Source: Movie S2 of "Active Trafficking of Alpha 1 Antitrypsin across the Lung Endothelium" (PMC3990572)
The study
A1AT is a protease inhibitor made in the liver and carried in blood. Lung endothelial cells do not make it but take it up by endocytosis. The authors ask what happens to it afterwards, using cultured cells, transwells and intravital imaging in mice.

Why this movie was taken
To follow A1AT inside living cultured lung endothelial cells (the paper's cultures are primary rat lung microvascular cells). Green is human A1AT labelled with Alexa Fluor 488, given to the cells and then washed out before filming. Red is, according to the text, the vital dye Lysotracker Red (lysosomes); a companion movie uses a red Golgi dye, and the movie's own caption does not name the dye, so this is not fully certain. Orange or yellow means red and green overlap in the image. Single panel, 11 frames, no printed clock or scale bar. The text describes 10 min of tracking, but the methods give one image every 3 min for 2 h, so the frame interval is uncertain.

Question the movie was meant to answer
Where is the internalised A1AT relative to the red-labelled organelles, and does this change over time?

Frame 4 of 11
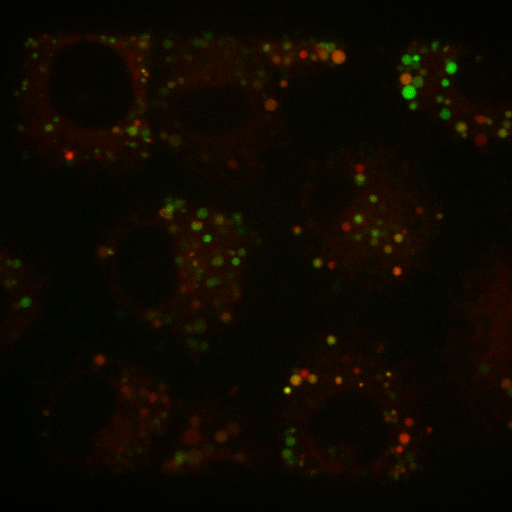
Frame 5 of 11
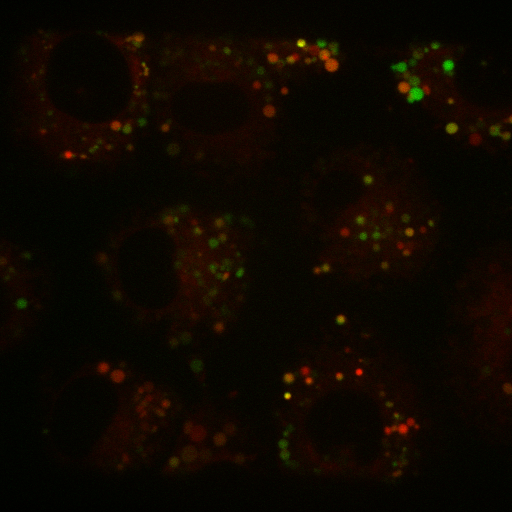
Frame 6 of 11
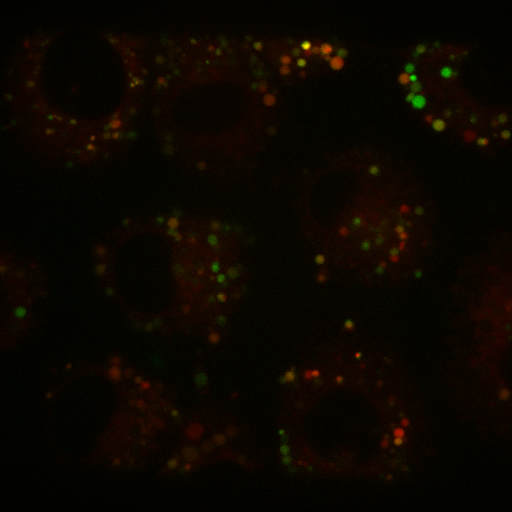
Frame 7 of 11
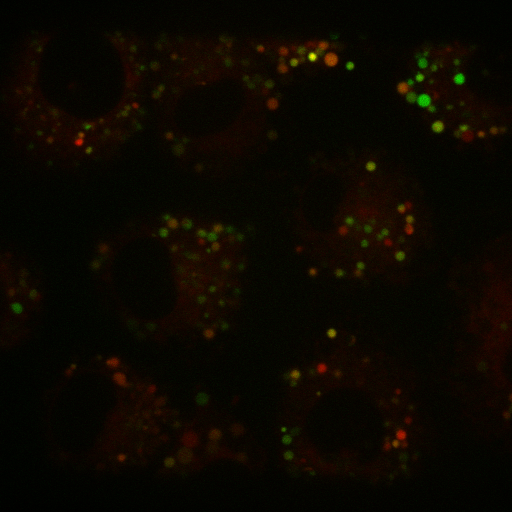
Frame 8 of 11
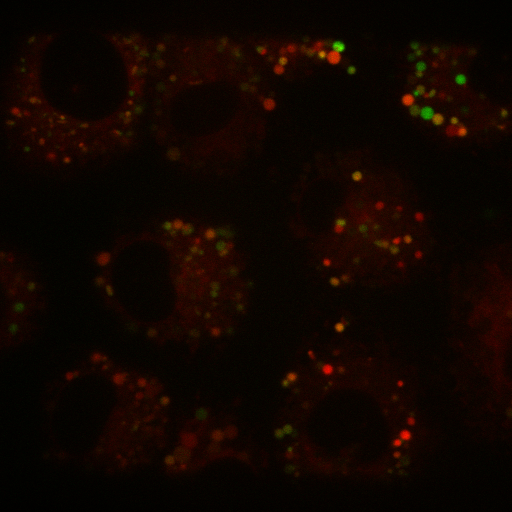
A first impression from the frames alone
A solitary A1AT body crosses an intercellular gap: possible cell-to-cell transfer. A dim, round, A1AT-rich body appears in frame 5 just below the central left cell, whose lower edge held A1AT-rich vesicles in frame 4. It then moves step by step to the lower middle cell and halts beside a dye-rich body. The notes treat it as a vesicle in a thin process of the receiving cell. The source could instead be the central left cell, through a thin bridge or as a released membrane-bound particle. The origin is a guess, because its first appearance is not linked to a parent.

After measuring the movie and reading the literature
Cargo packet slides between cells along a thread
In one event in one film, a small dye-stained packet carrying the blood protein alpha-1 antitrypsin moves along a thin thread between two lung endothelial cells; it probably came from the upper cell, but neither its origin nor its entry into the lower cell is proven.

This is one event, between one pair of cells, in one of two movies. Missing tests come first: no z-stack, no frame between 4 and 5, no labelled donor and no dedicated membrane marker. Origin and delivery are therefore inferred.

The moving body is real. It appears in frame 5, moves down 14-20 pixels per frame for four steps, and stops in frame 9 beside a dye-rich body of the lower middle cell, keeping that distance to the end. Cell drift is much smaller.

The red channel adds what the reader lacked. In frame 4 the lower edge of the central left cell is drawn to a point, and a thread runs from it to the lower cell. In frames 4-6 the thread exceeds all 18 control measurements. In frame 2 it does not exceed controls, and in frame 3 one control beats it. In frame 5 a separate dye-stained packet lies on the line, with dim gaps on both sides, and the A1AT body is inside it.

The likely parent is the central cell's tip. Four A1AT bodies fill it in frame 4; in frame 5 two remain, and the new body lies 20 pixels further on with about the green of the two missing ones. Two measurements weaken this. One or two of 29 neighbouring pairs match as well by chance, and the lower cell, which has A1AT-rich bodies of its own, loses about one body's worth of green at the same step. A body from there would have to jump about 95 pixels in one frame, so I still favour the central cell, at about 62%.

The main rival is a process of the lower cell retracting with its own vesicle, about 25%. That cell reached upward early on, and another cell in the field sends a vesicle out and takes it back. Against it, only a thread lay on the path in frame 4.

The force is untested, and so is whether the thread is an open nanotube, a closed tether or a retraction fibre. Entry into the lower cell is not shown.

The paper does not report this. Figure 5B matches frame 1 only and names the red dye as ceramide, so the text has swapped its two movies. Figures 3, 6 and S1 show no such event.

The nearest opened paper shows lysosomes passing between endothelial progenitors and HUVEC on nanotubes. What remains new is only the cargo and the cell type: a single suggestive case of a known kind.

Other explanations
(a) A process of the lower cell retracting with its own vesicle, about 25% (raised after). For: in f1-f2 its apex reaches up towards y 350-380; it owns A1AT-rich bodies and loses green at f4-f5; the lower right cell does this, sending a vesicle from (332, 340) in f4 to (341, 319) in f5 and back to (335, 356) by f11. Against: its A1AT-rich bodies lie about 95 px from the new body's first position; in f4 only a thread, not a broad process, occupies the path; two bodies are missing from the other cell's tip.

(b) Rising from another focal plane in the gap, about 6%. For: single plane; a blurred green body without red appears at (156, 361) in f6 only. Against: the body has a dye-stained sheath and lies on a thread already visible in f4.

(c) Free microparticle, about 4%. For: the paper finds A1AT in endothelial microparticles (Fig. 6F). Against: even steps along the thread and a stable stop.

(d) Late cytokinetic bridge or midbody, about 3%. For: thin bridge with a bulge. Against: no evidence that these are sister cells; not testable in 11 frames.

(e) Artefact, under 1%: drift is too small and the body is seen in 7 of 7 successive frames.

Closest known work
NEAREST: PMC3164368 (opened at passages). Lysosomes pass between endothelial progenitors and HUVEC on nanotubes, with a time-lapse at about 1 um/min. Same: organelle passage on a thread between endothelial-type cells. Differs: two cell types, stressed recipients, labelled donors, lysosomes. Left as new: only the cargo (endocytosed A1AT) and the cells (lung endothelium), from one event.

PMC4476149 (opened at passages): nanotubes between HMEC-1 cells hold lysosomes, mitochondria and lipid droplets. Differs: direct cytoplasm exchange was not seen; no A1AT.

PMC9256725 (opened at passages): mitochondria pass through nanotubes among blood-brain-barrier cells. Differs: cell pairs and cargo.

PMC6334941 (opened at passages): physical model citing bulges around large cargo in nanotubes. Differs: theory.

PMC8347715 (opened at passages): review of endothelial nanotubes; the find words, including antitrypsin, returned no antitrypsin result.

PMC3668949 (opening only): mitochondria from endothelial to cancer cells.

Seven searches listed no title or opening describing A1AT moving between cells on a bridge. This covers openly licensed papers only.

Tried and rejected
Minimal-cost path search for the thread: the null path beat it in f3 (7.80 against 4.00); dropped. Straight-line search, first checked only against f4 controls; wider controls hold for f4-f6 but fail for f2 and partly for f3. Green conservation as proof of parent: downgraded, since 1-2 of 29 neighbouring pairs match by chance. My first statement that the lower cell had no A1AT-rich body beforehand held only for its top; the full-cell scan found some deeper in that cell. Body G/(G+R) as a sign of dye mixing: rejected, red rises at f8. Isolated-body detector: finds the body in f5-f7 but also many edge vesicles, so it cannot count events. Two look-alikes: 0 of 2 cross. Speed in um not given: pixel size and interval unknown.

